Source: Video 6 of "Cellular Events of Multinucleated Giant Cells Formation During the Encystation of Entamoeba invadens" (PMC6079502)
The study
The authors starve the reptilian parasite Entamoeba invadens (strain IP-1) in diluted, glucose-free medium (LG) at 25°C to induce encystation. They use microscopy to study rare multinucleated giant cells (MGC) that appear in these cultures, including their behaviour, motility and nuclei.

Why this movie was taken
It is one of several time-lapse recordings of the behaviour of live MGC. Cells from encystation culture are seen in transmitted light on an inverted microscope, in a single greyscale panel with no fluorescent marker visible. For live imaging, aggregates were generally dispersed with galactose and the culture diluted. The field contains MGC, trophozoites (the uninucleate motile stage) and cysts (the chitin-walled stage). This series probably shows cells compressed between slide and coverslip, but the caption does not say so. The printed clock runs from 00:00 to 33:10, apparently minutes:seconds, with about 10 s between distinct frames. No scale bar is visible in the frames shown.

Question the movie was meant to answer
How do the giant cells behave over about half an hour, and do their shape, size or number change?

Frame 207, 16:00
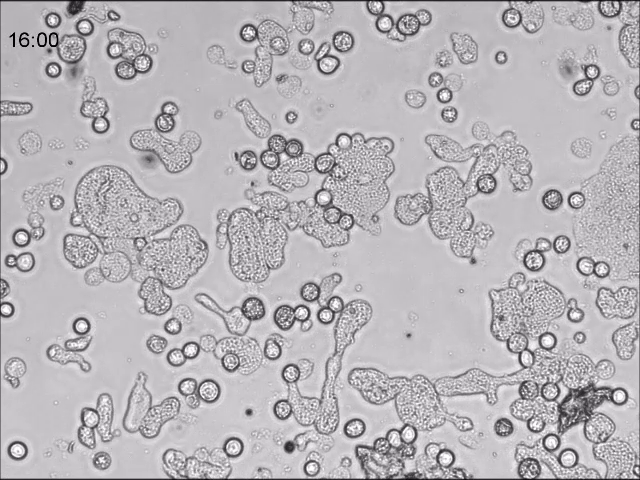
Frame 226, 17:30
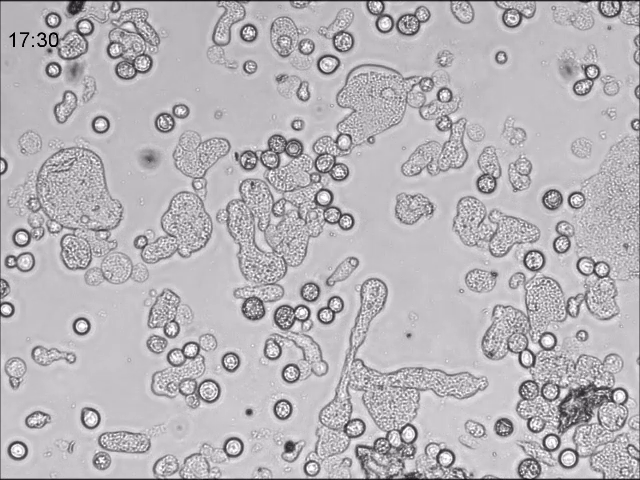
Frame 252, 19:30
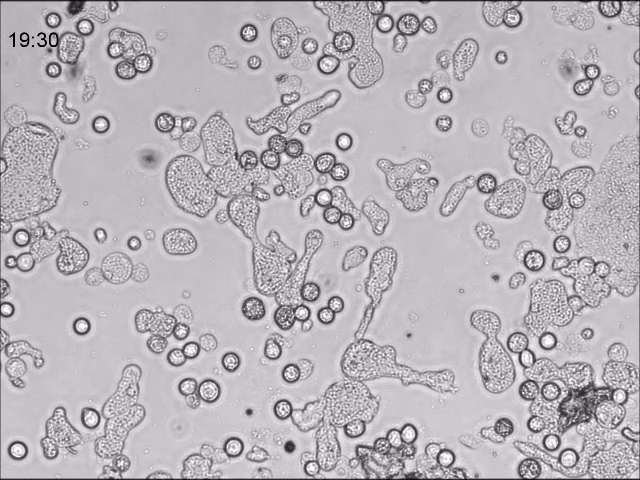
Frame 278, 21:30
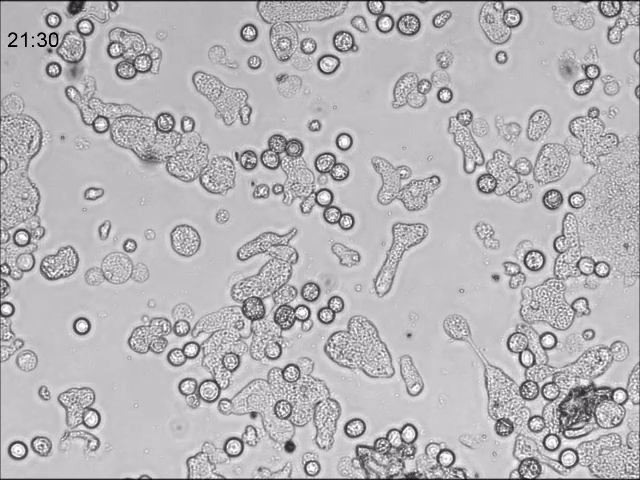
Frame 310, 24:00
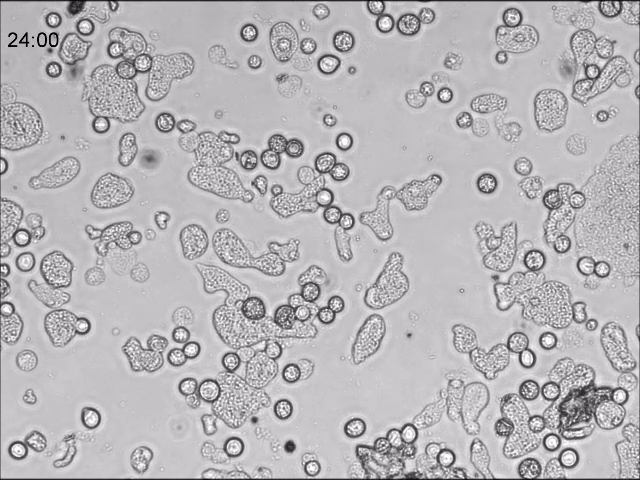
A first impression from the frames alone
Two separately outlined amoebae become one compact cell, with cytoplasm draining from one into the other. The frames show a clear gap at 16:40-17:20, a continuous outline at 17:30, a neck that survives stretching to 18:50, then emptying of the arm into the fragment and a single compact cell by 21:30. The final area is about 90% of the two bodies combined (earlier note). Most other contacts in this field come apart. Emptying and area conservation are harder to explain by overlap than a lost boundary, so this is the best visible evidence for fusion. Membranes and nuclei are not resolved. The bodies may also be recently separated kin, since both come from the same cluster (inference).

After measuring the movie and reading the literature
A torn-off amoeba fragment appears to fuse back
In one event, a piece torn off a cluster of giant amoebae stayed apart for about five minutes and then joined outlines with an arm that probably belongs to the body it had left, in a movie shown as an example of giant cells only splitting.

Giant cells of Entamoeba invadens pull themselves apart when squeezed, and this movie is presented as that process running to completion. The first reader noticed one event going the other way. No membrane label or dye exists here, so fusion itself cannot be tested, and the one stand-in for content mixing came out negative.

What is seen: at 17:00-17:20 a coarse-grained fragment and a fine-grained arm are separated by background; at 17:30 they have one outline. No rim crosses the neck in f233-243, though the same optics show a rim where the fragment lies on a third body, C. The neck survives pulling, the arm side shrinks from 1,812 to about 330 px, and by 21:30 there is one compact outline.

Tracing back adds something. The fragment was the head of a long neck running into the upper cluster. The neck broke at about 12:20-12:30, and the fragment sat alone, ringed by background, for over two minutes. The body at the other end of that neck later sent out the arm. So the likeliest story is a torn-off piece rejoining its source after five minutes. Bodies overlap along that trace, so parentage is inferred.

Several measurements go against fusion. The coarse and fine halves kept their textures to f278, and the right half was still fine at f284. In the paper's fusion movie, contents stream together within seconds, though in uncompressed cells. The body's area ranges over 91-110% of the two parts and jumps 17% in 10 s, so conserved area proves little. 'Draining' could be a tail pulled in behind a hidden interface. Of the fragment's two tracked contacts, both hid their boundary for a time but only one stayed joined; C came away. Fusion remains my choice at about 70%, close apposition the main rival, and refusion with the parent after a complete cut stands at 0.42.

The paper reports giant-cell fusion, shows daughters rejoining when the bridge is not severed, and infers fusion-fission cycles inside aggregates. E. histolytica halves also fuse back by an uncut bridge. What remains new is one candidate for rejoining after a complete cut, under confinement. It was not seen in 0 of 3 other cytofission movies, looked at only on sheets. Figures 2, 4 and 5 and the supplement text were read; Figures 1, 3, 6, 7 and 8 were not opened. Why the two joined is untested. Two dyes and a membrane marker would settle it.

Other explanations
1. Two cells tightly pressed or overlapping, never fused (about 27%). FOR: coarse and fine halves persist to about f284 by measurement; notch between lobes to f278; 'draining' could be B pulling in its own tail behind a hidden interface; A lost its boundary with C at f205-213 yet the two came apart. AGAINST: no rim across the neck at f233-243, whereas the same optics show one where A overlies C (f218-224); rounding at f280; no later separation seen.
2. A thread below resolution linked A and its parent throughout, so this was the known rejoining by an unsevered bridge (about 5-10%; it would also give fusion-like joining). AGAINST: background all round A for about 2.5 min and a clear gap at f220-224. Not excludable.
3. Fusion, but of A with a body other than its parent: about 35% of the fusion case, because cluster bodies overlap at f162-177.
4. Splice, drift or focus artefact (under 2%): fixed cysts and debris stay in place.
5. Kin-specific fusion: unsupported; C came from the same cluster and did not stay joined.

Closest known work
Nearest: PMC6079502 (source, opened): same cells; MGC fusion, rejoining by an unsevered bridge, and a proposed fusion-cytofission cycle. What is left as new: one visible candidate of a fragment rejoining after an apparently complete cut, under confinement.
PMC2659751 (opened by keyword): E. histolytica, 8 of 40 divisions failed, the unsevered bridge contracted and the halves fused. Differs: species, uncut bridge.
PMC10543420 (review, opened by keyword): restates MGC fusion and cytofission; the passages returned give no refusion after a cut.
PMC3349023 (abstract opening only): osteoclasts followed live for fusion and fission; general parallel.
PMC7374626 (abstract opening only): multinucleate Acanthamoeba divide by stretchy bridges; no refusion in the part seen.

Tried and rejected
First two segmentations (local variance) included halo and background and were discarded. Texture values for B at f218-222 were contaminated by neighbours. The texture-map sheet was dominated by edges. 'Draining' as proof: the area fall is real, but a cell retracting its own tail gives the same curve. Excess arm area at f239-243 as proof of transfer: withdrawn, since area swings 17% in one body. Area conservation as proof: weak (91-110%). Granule mixing as proof: negative to about f284; not calibrated on a known fusion. In Video_2, by eye, contents stream together within seconds and even out in under a minute, in uncompressed cells, which also weighs against fusion here. Kin preference: rejected. Not run: tracking every contact in this movie to give a rate of lasting joins.

